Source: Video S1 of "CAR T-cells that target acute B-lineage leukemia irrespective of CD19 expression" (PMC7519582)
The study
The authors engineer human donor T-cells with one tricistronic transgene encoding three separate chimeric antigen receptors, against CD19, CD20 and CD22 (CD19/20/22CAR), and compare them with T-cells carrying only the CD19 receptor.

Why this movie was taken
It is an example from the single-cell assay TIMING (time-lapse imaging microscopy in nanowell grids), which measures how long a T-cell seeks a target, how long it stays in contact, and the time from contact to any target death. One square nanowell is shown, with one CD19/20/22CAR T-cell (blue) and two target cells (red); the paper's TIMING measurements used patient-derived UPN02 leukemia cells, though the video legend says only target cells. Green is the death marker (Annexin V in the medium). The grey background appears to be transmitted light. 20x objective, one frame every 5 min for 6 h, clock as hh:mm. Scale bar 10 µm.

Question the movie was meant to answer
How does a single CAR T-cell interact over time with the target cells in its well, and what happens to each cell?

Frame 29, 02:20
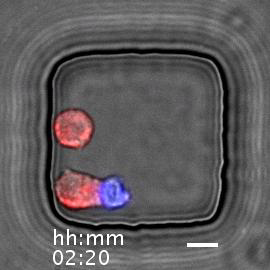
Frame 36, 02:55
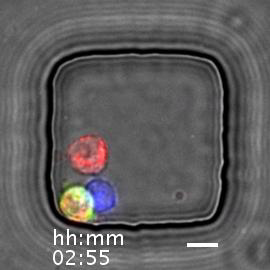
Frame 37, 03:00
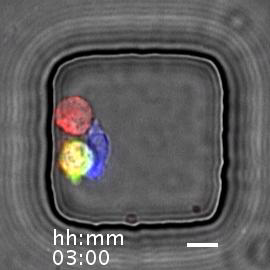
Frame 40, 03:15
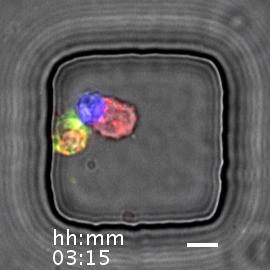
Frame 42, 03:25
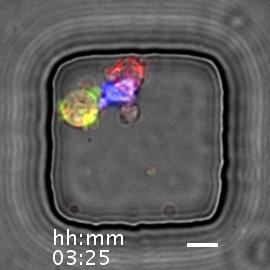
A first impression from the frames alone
The T-cell commits to and kills a second target without releasing its first victim. Seen: at 03:00 the T-cell lies along the Annexin V-positive corpse with its narrow tip at the survivor. It caps the survivor at 03:05, and at 03:25 it is stretched between both victims, with a thin process still on the first, as the second collapses. Corpse and T-cell had moved together about 15 µm. Known from the notes: in earlier CD19 CAR T-cells in this assay, detachment usually came before target apoptosis. Inference: the old contact is probably passive residual adhesion while the killing machinery re-aims, or three receptors may slow release. One cell cannot tell whether receptor number matters.

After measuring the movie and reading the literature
Killer cell attacks again while touching first victim
In the one well filmed, an engineered T-cell attacked and killed a second leukemia cell while, as far as 5-minute images can show, still touching the first one it had killed; the same behaviour is already in print for natural killer cells, and this well is shown without comment in the paper's own figure.

This rests on one T-cell, one well and one second kill, at 5-min sampling in 2D. No label shows adhesion or granules, and no control movie exists; mechanism is therefore untested.

One CAR T-cell meets two leukemia cells. It engages the first at 02:10; that cell collapses at about 02:25 and turns Annexin V-positive at 02:40-02:45. A release-first killer would then move off. This one reaches the second cell at 03:00, caps it at 03:05, the cell blebs at 03:20 and collapses by 03:35, and its Annexin V is clear from 04:45. Throughout, the T-cell stays against the first corpse: within 0.7 µm in 40 of 40 frames (f34-73) measured to the round corpse alone, and in 39 of 40 at a tighter T-cell threshold. In the claimed window (f37-42) it is 6 of 6.

Evidence against an intact link: at the strictest threshold only 18 of 40 frames are within 0.7 µm, and f43 opens to 1.9 µm, so the neck there is dim. The neck holds a refractile spot that could be bleb or debris. The shared 14 µm move is matched by the second leukemia cell (13 µm), so it is not towing. What survives is duration: chance touches reach the same small gap but last at most 4 frames.

The likeliest reading is residual adhesion to a sticky corpse while a new synapse forms. The T-cell also stays with the second corpse, and the bodies remain clumped to the end, so retention is not special to re-aiming. That the killing machinery turns is reasonable but unseen. The suggestion that three receptors slow release runs against the paper's population data: triple-CAR contact with targets two and three is shorter, and the authors describe a stronger but shorter-lived synapse.

The source paper prints this well as Fig. 3g, labelling 02:50 'Tseek: Target 2' while the T-cell still abuts target 1, and draws detachment before death in Fig. 3f. Text and supplements do not comment. In CD19 CAR T-cells in this assay, detachment preceded death as a group trend, so this cell departs from it. But NK cells killing a second target without prior detachment are in print, as are sequential kills with retained dead targets.

Verdict: observation sound within resolution, interpretation partly supported, one new case of a known behaviour. In this well the seek and contact phases overlapped; how common that is, is unknown.

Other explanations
1) Active first synapse kept alongside the second (about 10%). For: contact stretched between both at f42-44. Against: first cell was Annexin V-positive 15 min before the second was engaged, and the interface thins. Untested, no reporter.
2) Debris bridge or crowding with no cell-cell adhesion (about 20%). For: refractile spot in the junction f41-45 and a similar granule at the interface f32-35; all three cells moved together f36-37; 1.9 µm opening at f43 at strict threshold; from f45 the collapsing second target is wedged between. Against: 40 frames of apposition versus at most 4 for passive pairs, although corpses may simply be stickier than live cells.
3) Three receptors slow release (under 5%). Against: Fig. 3i, contact time not different for target 1 and shorter for targets 2 and 3 in triple-CAR cells; Discussion: synapse 'stronger but has a shorter span of existence'; Fig. S7: surface CD19CAR falls to the level of untransduced cells at 4 h with CD19+ Daoy cells. One movie cannot test it.
4) Brief release and re-contact between frames: not excluded; if true, the claim 'without releasing' fails.

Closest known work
Nearest opened: PMC8008054, NK cells in microwells 'occasionally ... can kill a second target without prior detachment from the previous target', also in 3D Matrigel. Same event; differs in cell type (NK, CD16) versus a trivalent CAR T-cell. What is left as new: only one example in one CAR T-cell, and overlap of the phases that this assay scores as separate.
PMC1828617 (opened): NK cells contact two or more targets at once, some stay attached after lysis, killing strictly sequential.
PMC6122987 (opened): NK cell stays on its dead target under TAPI-0; no second kill in the passage read.
PMC9433104 (opened): CD19 CAR T-cells in TIMING, detachment precedes apoptosis for single and serial killers; same assay, opposite order as a group trend.
PMC4288473 (opened, meeting abstract): serial-killer CAR T-cells in TIMING; no release order.
PMC4979520, PMC5059872 (not opened, search openings only): CTLs must detach for serial killing; WF10 blocks it.
Not readable: Wiedemann 2006 (reference title); Liadi 2015 (reference title; the id I tried was not in the collection). A CAR T precedent may be there.

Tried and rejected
Towing from shared motion: rejected, target 2 moved too. First contact mask: could include target 2's Annexin V after f58; replaced by a core-only mask, which kept the result at thresholds 25 and 50 and weakened it at 80. Link-width measure: threshold-dependent, used only as a rough range. Slower release from receptor number: against Fig. 3i. Simultaneous kill: rejected, first Annexin V at 02:40-02:45, second target's first bleb at 03:20 and Annexin V at 04:45. Repeat or control movies: none.

